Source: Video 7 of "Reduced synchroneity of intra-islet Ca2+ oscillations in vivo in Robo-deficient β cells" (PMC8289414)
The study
The authors delete Robo1 and Robo2 only in the β cells of mice (Robo βKO), a model already known to have disrupted arrangement of endocrine cell types in the islets of Langerhans. They image islets in the intact, externalised pancreas of anaesthetised mice to test how islet architecture relates to β cell calcium activity.

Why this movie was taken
It is one of several intravital recordings of Robo βKO islets, to be compared with control islets. Green is GCaMP6s, a calcium sensor (brighter when calcium rises), delivered by AAV8 under an insulin promoter; expression is mosaic, so not every β cell carries it. Red is nuclear H2B-mCherry, marking lineage-traced β cells. Glucose was injected intraperitoneally and recording began once blood glucose exceeded 200 mg/dL. Single panel, multiphoton, about 0.2 Hz (about 5 s per frame) for about 10 min; clock in min:s. The caption gives z-stacks of eight slices 8 µm apart, but the methods pair 0.2 Hz with three slices; how slices are displayed is not stated. Scale bar 100 µm.

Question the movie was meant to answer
How does β cell calcium change over time after glucose, and how does its timing compare between different parts of this islet?

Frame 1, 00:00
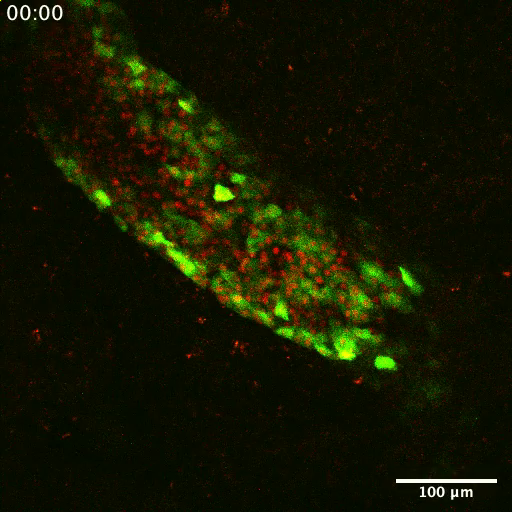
This islet of Langerhans is still supplied by blood in a living mouse, and its β cells should already be sensing the injected glucose. Normally, β cells metabolise glucose to ATP, which closes K-ATP channels. The membrane then depolarises, calcium enters through voltage-gated channels and insulin is released. In other mouse islets, gap junctions of connexin 36 pass the depolarisation between β cells, so their calcium oscillates nearly together. Robo βKO disturbs the arrangement of endocrine cell types, and the recording tests whether distant β cells still share one rhythm.

The β cells form an elongated islet, roughly 500 µm of it visible, that runs out of the field, within unlabelled tissue that is probably mostly exocrine. H2B-mCherry nuclei pack its interior, many within a GCaMP6s-bearing cytoplasm, while others show little sensor, either because they lack it or because their calcium is low. GCaMP6s is strongest along one margin and in scattered single cells. A few of these reach the recording's brightness ceiling, perhaps from heavy expression or sustained high calcium, so a further change in them could be hidden.

The sensor signal is moderate but widespread, reaching the interior, both margins and both visible ends, so calcium may already be raised across the islet. One frame cannot separate calcium from sensor dose or depth: only changes within the same cells will reveal activity and its timing.

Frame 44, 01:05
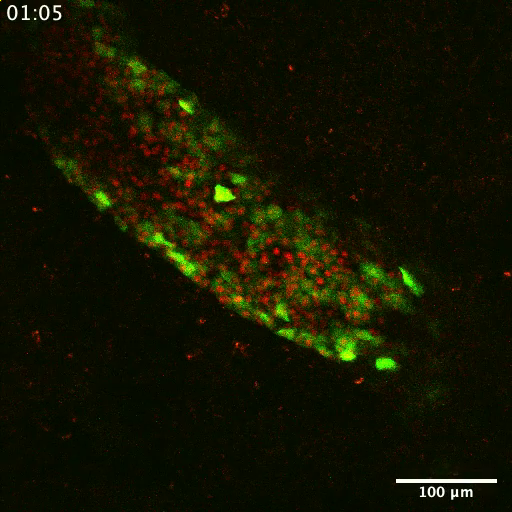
The β cells let calcium drift down together and then, in the last sample, begin to lose it faster. Over the first 60 s, GCaMP6s fades by about 15% in the interior, along both margins and toward both visible ends, with no cell flashing on. By 01:05 it drops a further 10% within 5 s, and the step is largest toward the end that leaves the field, so those cells may be the first to leave a raised state. H2B-mCherry nuclei keep their positions and contrast, so gross movement or loss of focus is unlikely.

In other islets, such a decline occurs when K-ATP channels reopen or calcium channels close, and pumps clear the calcium into the ER and out of the cell. Bleaching of the sensor could explain the slow part, but not the sudden step, and only recovery would exclude it altogether. A shared decline also does not yet show coupling. The few very bright cells barely change, but they sit at the recording's brightness ceiling, so a fall in their calcium could be hidden.

My starting reference may therefore have been partly elevated calcium, not a resting baseline.

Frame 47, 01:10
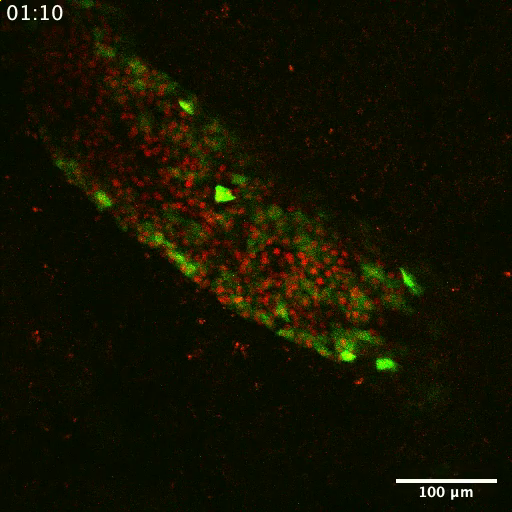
The β cells throughout the visible islet now lower their calcium together: GCaMP6s loses more than a quarter of its signal within one 5 s sample, in the interior, along both margins and toward both visible ends. The end that leaves the field, which had started down one sample earlier, is now level with the rest. The H2B-mCherry nuclei hold their places and contrast, so general light loss or defocus is unlikely.

This abrupt drop is hard to explain by bleaching, which should continue gradually, and so strengthens the reading of a real calcium decline. Probably the cells are repolarising as K-ATP and other potassium channels outweigh calcium entry, while pumps clear the ion. The shared fall hints that coupling survives here. However, in mouse tissue slices calcium waves cross about 80–100 µm per second (PMC3554663), so one could traverse much of this islet between samples, hiding its path. A shared rise would test coupling better. The few brightest cells again barely dim because they are at the recording's ceiling. The sensor's weaker spill into the mCherry channel does fall in the large central cell, so its calcium is probably dropping too.

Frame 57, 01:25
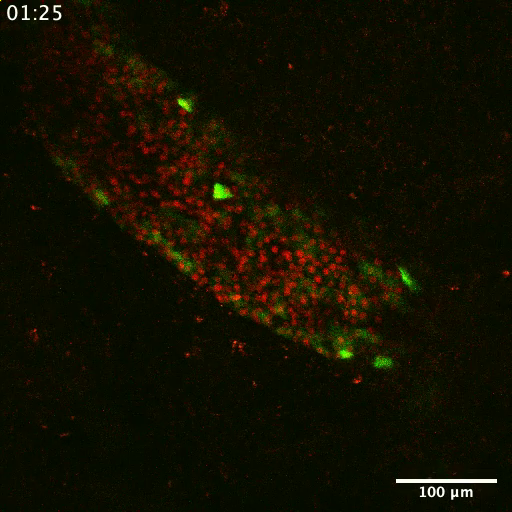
The β cells keep lowering their calcium together towards what is probably the quiet phase of an oscillation. GCaMP6s weakens by about 40% over 15 s in the interior, along both margins and toward both visible ends, with no region recovering or visibly holding out. H2B-mCherry nuclei stay distinct with only a slight shared shift, so lost focus is unlikely to explain it.

The fall outlasts the roughly seconds-long decay known for GCaMP6s, so sensor kinetics alone cannot set its pace. Probably calcium entry has largely stopped as the cells repolarise, while SERCA and plasma-membrane pumps clear the remainder and insulin release falls. Without a rebound, this could still be a one-off decline after the first glucose response.

The very bright cells near the far tip now dim, whereas the large central one still looks bright. It is so bright that the recording clips it: the sensor's weaker spill into the mCherry channel continues to fall there. Its calcium therefore also declines and it is not a cell with its own rhythm, although it may lag its neighbours. The common fall remains compatible with coupling.

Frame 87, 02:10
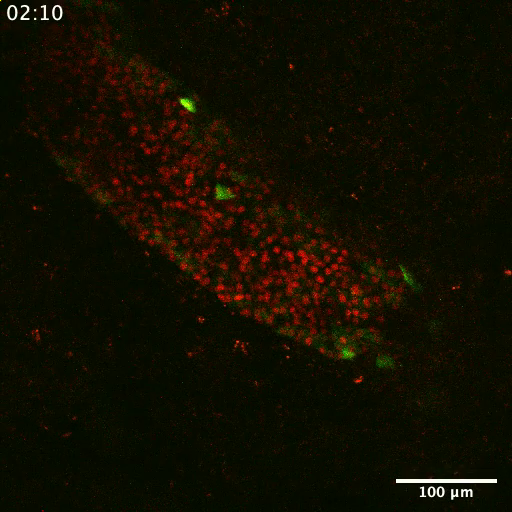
The β cells complete their shared calcium decline, settle into what is probably the quiet phase, and begin to stir at its very end. GCaMP6s falls mainly until about 01:45–01:55 in the interior, along both margins and toward both visible ends, then nearly levels off. H2B-mCherry nuclei stay distinct, arguing against lost focus. This fast-then-flat course suggests calcium nearing a low plateau more than steady bleaching. Probably open K-ATP channels keep the cells hyperpolarised, so extrusion and SERCA uptake balance the small remaining entry, and insulin release should be low.

The large central cell now dims clearly as its signal drops below the recording's ceiling. One margin cell stays bright throughout and is the clear exception; it may be a heavy expresser, uncoupled or damaged with high calcium.

In the last sample GCaMP6s turns upward by about a quarter of its low level, after falling in every previous one. The gain is faint but widespread, from the end that leaves the field to the tip cluster, so it exceeds flicker and may be the foot of a new rise. The nuclei lose a little contrast in the same sample, so a small focal shift could add to it. It does not single out one leading region.

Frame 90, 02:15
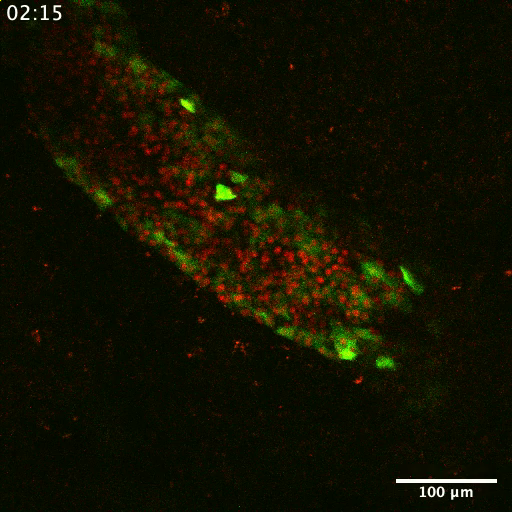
The β cells fire a new calcium rise across the whole visible islet, ending the quiet phase. Between one sample and the next, GCaMP6s climbs to nearly half of its full swing in the interior, along both margins and toward both ends, and the large central cell recovers strongly. Probably K-ATP channels closed enough to depolarise the cells, voltage-gated channels opened and calcium rushed in, which should renew insulin release. The H2B-mCherry nuclei hold their places and contrast, so a focal change cannot explain brightening of so many cells at once.

This rebound rules out bleaching or a one-off decline as the main explanation. The abrupt rise after a slow fall fits an oscillation. Recruiting nearly 500 µm of islet within about 5 s favours surviving gap-junction coupling despite Robo loss, although a common nerve or blood-borne input remains possible. All regions are between about 40% and 55% of the way up. The long margin toward the end that leaves the field is furthest along, perhaps by a second or so, but optical slices taken in turn within one sample could mimic so small a lead. Interior cells still dark may lack sensor or be inactive.

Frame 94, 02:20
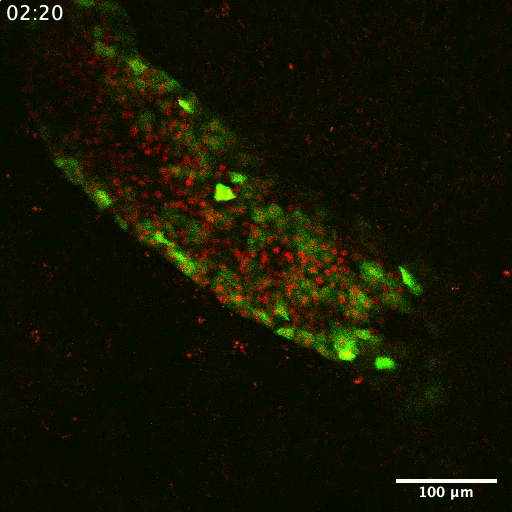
The β cells are still driving calcium upward, so the upstroke begun at 02:15 extends into a second sample. GCaMP6s brightens further in the interior, along both margins and toward both visible ends, while H2B-mCherry nuclei hold their places and do not brighten in parallel. GCaMP6s normally responds to calcium within about a second, so sensor lag alone is unlikely to explain the extra climb. Probably sustained firing keeps voltage-gated calcium entry ahead of pumping, with any ER release adding to it.

The rise is shared but uneven: one cell just inside the long margin near the tip barely showed at 02:15 and now stands out. It may have joined late, as a weakly coupled or less excitable cell would, though a slight focal shift could also reveal it. The previously constant margin cell looks smaller and slightly dimmer, which also suggests such a shift. No whole region lags visibly, so coordination across the islet still holds at this 5 s resolution.

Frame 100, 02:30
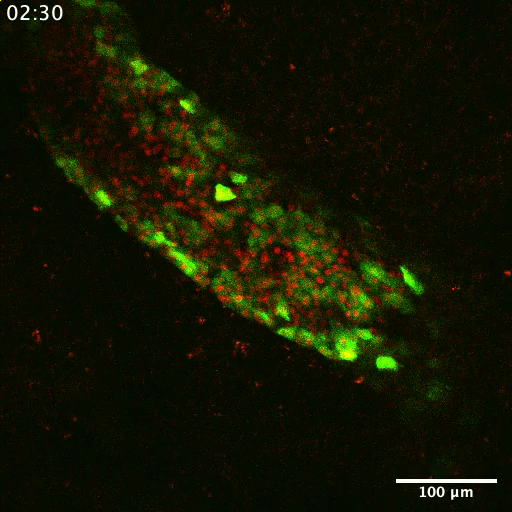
The β cells keep raising their calcium together, but the climb is slowing towards what is probably the active plateau. Over these 10 s GCaMP6s goes from about 70% to 90% of its full swing in the interior, along both margins and toward both visible ends, against nearly half the swing in the single jump at 02:15. In other islets, bursts of action potentials during the active phase hold calcium high until entry and clearance balance, sustaining insulin release; that balance is probably being approached here. The large central cell shows no change because it is already at the recording's brightness ceiling.

The cell just inside the long margin near the tip catches up with its neighbours, so it was late by only a second or two. The faint cell beyond the tip brightens along with the islet, having also trailed slightly at 02:15, and its rise is better read as calcium than as refocusing, because the H2B-mCherry nuclei keep their contrast. No region turns down first, so the islet still shares one phase at this sampling; the next fall will test whether it also ends together.

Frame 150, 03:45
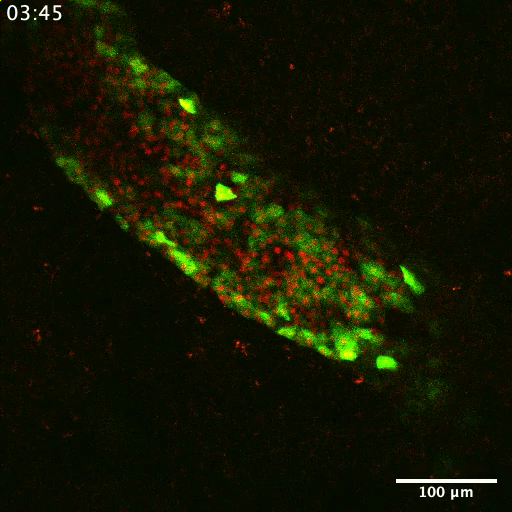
The β cells hold calcium high together in a sustained active phase, now at least 90 s old. After the climb levels off, GCaMP6s stays elevated in the interior, along both margins and toward both visible ends, with a shared sag of only about 5% by 03:45. No region drops out. Probably repeated bursts of action potentials keep calcium entry close to pumping, which should sustain insulin release. Gradual inactivation of calcium channels, or slow reopening of K-ATP channels as pumping consumes ATP, could cause the sag, though bleaching could add to it.

The cell just inside the long margin near the tip dims more than its neighbours, though a small focal shift could contribute. The bright margin cell does the opposite: from about 03:20 it brightens and enlarges on its own while the nuclei beside it stay equally sharp. Calcium overload in an injured or uncoupled cell is one possibility, growing autofluorescence another.

This slow sag resembles the fade before 01:10, so what I first called a decline was probably the late plateau of an earlier active phase. Minute-scale phases fit the slow oscillations known in mouse islets; whether this one ends in unison remains the test.

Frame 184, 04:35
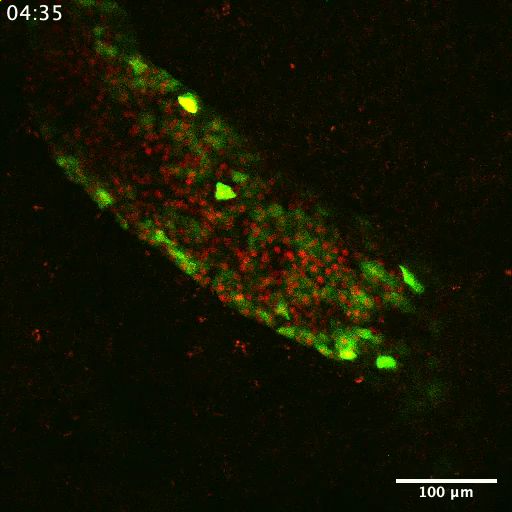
The β cells let calcium sag together through the late plateau, and by 04:35 those in the middle of the islet begin to leave the active phase. GCaMP6s fades slowly by about 10% until 04:30. In the last sample it drops by about a quarter of its swing in the interior and nearby margin, somewhat less in the tip, and under a tenth toward the end that leaves the field. H2B-mCherry nuclei stay distinct and in place, so lost focus is unlikely to explain it. Probably K-ATP channels are reopening, and the middle cells cross the point where pumping outpaces entry a few seconds before the others.

A similar slow fade preceded the sharp fall at 01:10, but that fall began toward the open end. The group that first stops may therefore not be fixed. If this drop leads to quiet too, the cycle is roughly 3.5 min. The large central cell and the brightest tip cells appear to hold up because they are at the recording's ceiling.

The bright margin cell keeps growing brighter and larger until both channels are saturated. Nuclei beside it stay equally sharp, so the change is probably private to this cell rather than a focal shift.

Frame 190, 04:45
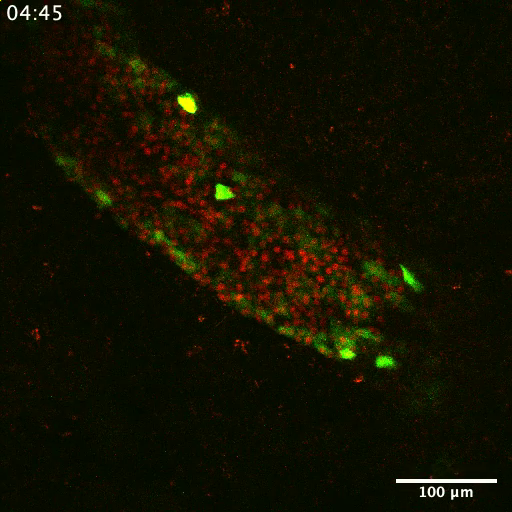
The β cells now all leave the active phase within a few seconds of one another, so the islet shares the end of an oscillation as well as its start. GCaMP6s drops by 04:40 and again by 04:45 in the interior, along both margins and toward both visible ends, while H2B-mCherry nuclei stay distinct, so the loss is not mainly defocus. Probably repolarisation closes the voltage-gated calcium channels across the islet while pumps clear the calcium, which should cut insulin release.

The fall is not quite simultaneous. The middle is furthest down at 04:40, the tip follows closely, and the end that leaves the field trails by about 3–5 s, nearly catching up by 04:45. Spread of repolarisation through coupled cells would give such a lag, although local differences in metabolism could too.

This fall comes about 3.5 min after the one at 01:10, supporting a slow, repeating rhythm and favouring surviving coupling despite Robo loss. Shared input remains possible.

The cell just inside the long margin near the tip loses about half its signal by 04:40, slightly ahead of its neighbours. The large central cell and the bright margin cell seem to hold up only because they are clipped at the recording's ceiling.

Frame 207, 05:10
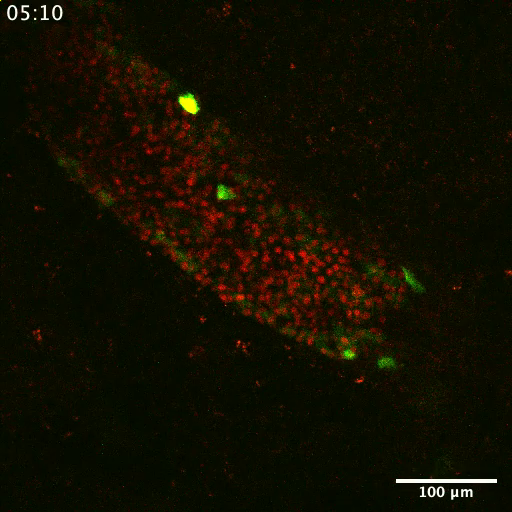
The β cells carry their shared calcium fall into a second quiet phase, so the islet repeats the same course as after 01:10. GCaMP6s drops most between 04:45 and about 05:00, then more slowly, in the interior, along both margins and toward both visible ends, and the regions are now level again. H2B-mCherry nuclei stay distinct, so lost focus cannot explain it. With voltage-gated entry probably largely shut by reopened K-ATP channels, SERCA and plasma-membrane pumps clear the remaining calcium, and insulin release should wane.

The large central cell and the bright tip cells now dim clearly, after most neighbours. Much of that delay arises because their signal must first drop below the recording's ceiling: the sensor's unclipped spill into the mCherry channel had been falling in them since 04:45. Only the central cell may truly be slower, as heavy sensor that saturates or buffers calcium would make it.

The bright margin cell sits out a second fall, pinned at the ceiling in both channels. It may be damaged, calcium-overloaded or autofluorescent, and I would not read it as ordinary β cell calcium. The previous quiet phase ended about 65 s after its fall began; a shared rise near 05:45 would confirm the rhythm.

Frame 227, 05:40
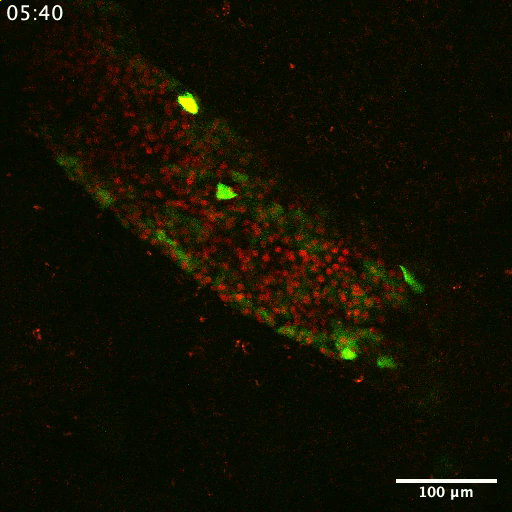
The β cells fire a second shared calcium upstroke, completing a slow oscillation and meeting the prediction from the last cycle. GCaMP6s continues to settle slightly until 05:35. By 05:40 it covers about 30% of its swing, in the interior, along both margins and toward both visible ends. This rise comes 3 min 25 s after the one at 02:15 and ends a quiet phase of about 60 s, close to the previous 65 s. Probably ATP recovered while calcium was low, closing K-ATP channels until the cells crossed threshold and calcium channels reopened, renewing insulin release.

No region rises before 05:40, so any leader acted within 5 s. Relative to its own range, the long margin toward the end that leaves the field is furthest up and the opposite margin at that end is least, with the tip between; optical slices taken in turn within the sample could create this. Repeated recruitment favours surviving coupling despite Robo loss, without excluding shared rhythmic input. The cell just beyond the tip brightens only slightly, perhaps because it is weakly coupled or lagging. The H2B-mCherry nuclei keep their contrast, so a focal shift does not accompany the upstroke.

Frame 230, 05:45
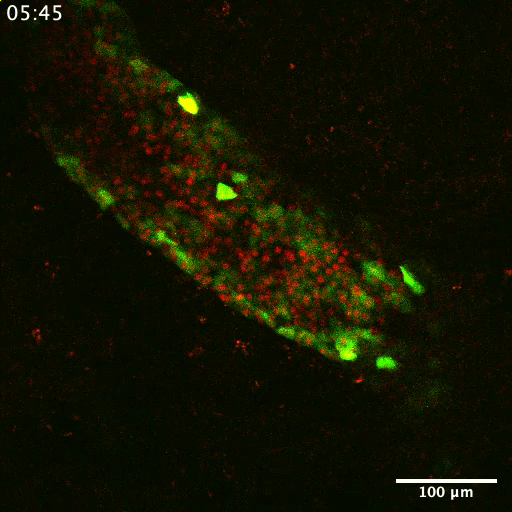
The β cells carry the second upstroke through another sample, repeating the two-step climb of 02:15-02:20. GCaMP6s gains another third of its swing in the interior, along both margins and toward both visible ends, while H2B-mCherry nuclei hold their places and do not brighten in parallel. Sensor lag alone is unlikely to explain 5 s of added climb. Probably newly resumed bursting still brings calcium in faster than pumps remove it.

The cell just beyond the tip now brightens strongly, so it was lagging by a few seconds rather than weakly responsive as I had suggested. At the end that leaves the field, the margin that was faintest at 05:40 has caught up with the tip, while the opposite, long margin remains slightly ahead of both. The two margins of one end thus differ more than the two ends do, which does not fit a wave sweeping from the tip. The spread is about one sample at most and could include slice timing, so coordination across the islet still holds. The bright margin cell stays at the recording's ceiling.

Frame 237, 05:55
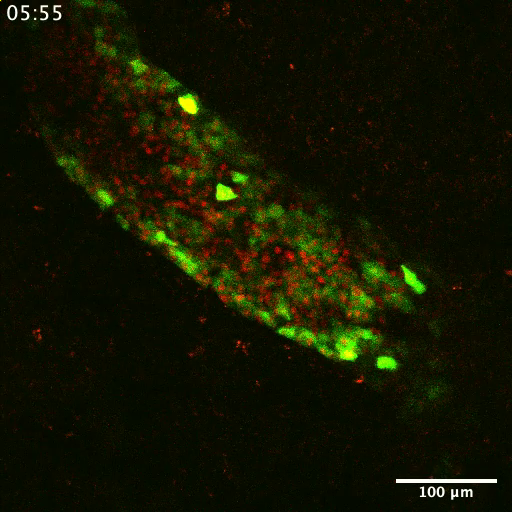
The β cells are still adding calcium together, but the second climb is slowing towards its active plateau, as the first did by 02:30. GCaMP6s gains about 17% and then 8% of its full swing in the two 5 s steps, against about a third in the step before, in the interior, along both margins and toward both visible ends. The large central cell shows no change because it is at the recording's ceiling. Probably resumed bursting is bringing calcium entry close to balance with pumping, keeping insulin release high.

The cell just inside the long margin near the tip lags its neighbours modestly until 05:50 and joins them at 05:55. It was also slightly late in the first cycle, so weak coupling or low excitability remains possible, though its signal flickers. The faint cell beyond the tip also rises a little behind the islet, as it did in the first cycle. H2B-mCherry nuclei keep their contrast and hardly move, so refocusing is an unlikely cause of either lag. No whole region lags or turns down, leaving coordination across the islet intact at this sampling.

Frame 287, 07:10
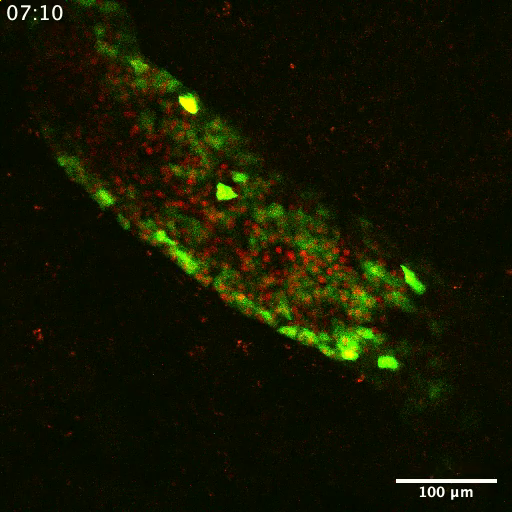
The β cells hold their calcium high together through a second sustained active phase, now 90 s old and much like the first at the same age. GCaMP6s stays elevated in the interior, along both margins and toward both visible ends, with at most a slight shared sag and no region dropping out or pulsing on its own. H2B-mCherry nuclei barely shift, so tissue movement is not hiding a local change. Probably repeated bursting keeps calcium entry nearly matched to pumping and sustains insulin release. Bursts lasting seconds or less would be blurred at this sampling.

The late-rising cell just inside the long margin near the tip again fades somewhat more than its neighbours. That repeats its first-cycle behaviour and fits weak coupling or low excitability, although so thin a cell remains sensitive to focus.

The first active phase lasted about 145 s before its sharp fall, so a matching rhythm predicts a shared drop near 08:05.

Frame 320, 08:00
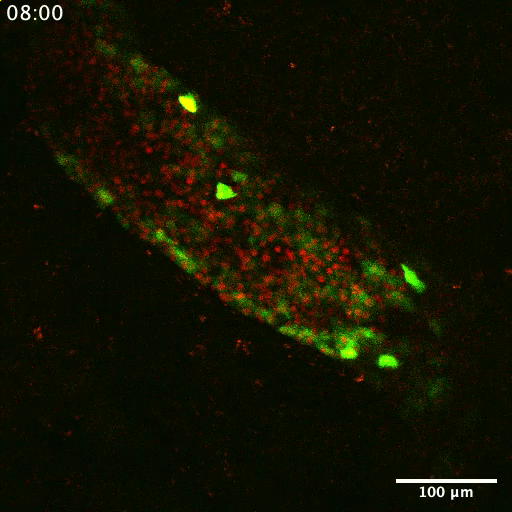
The β cells leave their second active phase close to the predicted time, and the exit sweeps from the end that leaves the field toward the tip. GCaMP6s sags slightly until 07:50. At 07:55 the cells toward the open end have lost about 40% of their swing and the middle about 20%, while the tip is still on its plateau. By 08:00 the tip falls too. H2B-mCherry nuclei stay distinct and in place, arguing against defocus. Probably K-ATP channels reopen far enough in the open-end cells first, and their repolarisation spreads through coupled neighbours while pumps clear the calcium, so insulin release should fall along the same path. This active phase lasted up to 140 s, against about 145 s before, so the slow rhythm is nearly regular.

The delay between the two visible ends is about 5–10 s. That suggests a front of roughly 40–50 µm per second, within the range estimated for islet calcium waves (PMC3554663). The first fall also began toward the open end, but the second began in the middle, so the starting site changes between cycles. In isolated mouse islets the wave axis often rotates in this way (PMC11820133).

The clipped central and tip cells cannot time this fall. The ordered exit still points to coordination despite Robo loss, but with a resolved lag.

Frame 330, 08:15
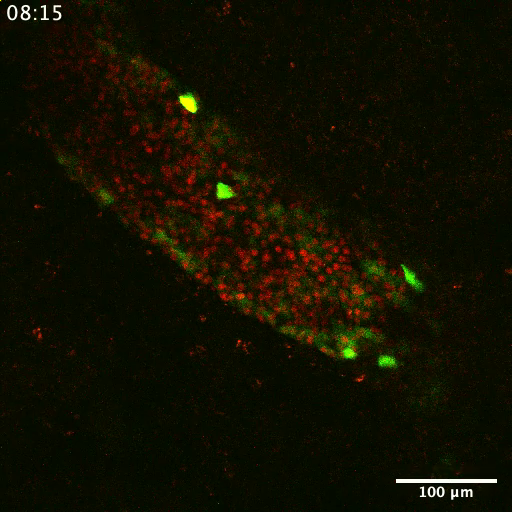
The β cells carry their third calcium fall toward another quiet phase, with the tip running about one sample behind the end that leaves the field. GCaMP6s declines stepwise from 08:00 to 08:15 in the interior, along both margins and toward both visible ends, with no region rebounding. H2B-mCherry nuclei stay in place and keep their contrast, so dimmer imaging cannot explain the loss. Probably calcium entry is now largely shut while SERCA and plasma-membrane pumps clear the remainder, so insulin release should be waning.

The tip cluster, which held up longest, now dims clearly too. Its lag of roughly 5 s persists as both ends decay and is present in moderately labelled cells, so heavy or saturated sensor near the tip does not create it. The tip cells therefore probably stopped admitting calcium a few seconds later, rather than clearing it more slowly. The large central cell and the bright margin cell seem to fade little because they are at the recording's ceiling.

Sharp falls now recur about every 3.4 min, so another shared rise is expected near 09:00.

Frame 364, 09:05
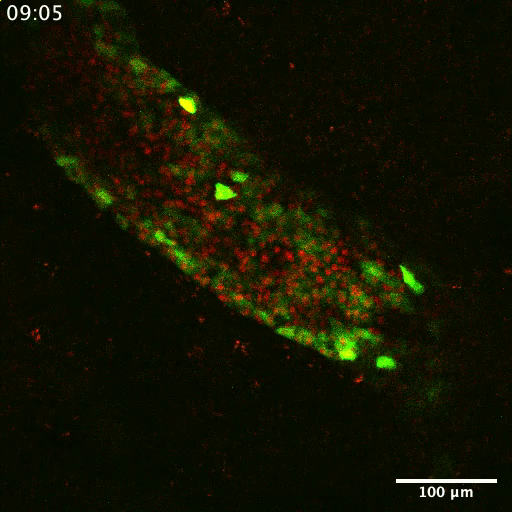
The β cells complete their third quiet phase and then fire another shared calcium upstroke at the predicted 09:00. GCaMP6s keeps settling slowly until 08:55, with no region recovering early. By 09:00 it covers about a third of its swing, and by 09:05 about two thirds, in the interior, along both margins and toward both visible ends. Upstrokes therefore recur about every 3.4 min, after quiet phases of roughly 60-65 s. Probably ATP recovers and K-ATP channels close until the coupled cells cross threshold, reopening calcium channels and renewing insulin release.

The tip, which was last to fall, rises with the rest, so its lag did not carry over to the upstroke. At 09:00 the long margin toward the end that leaves the field is again furthest up, as in both earlier upstrokes, though only by a second or two, which slice timing could mimic. The large central cell and brightest tip cells recover quickly to the recording's ceiling.

The tissue shifts by about 3 µm as the upstroke begins and the H2B-mCherry nuclei lose a little contrast, but this is too slight to explain a fourfold brightening. Three recruitments of the whole visible islet favour surviving coupling despite Robo loss, though shared input remains possible.

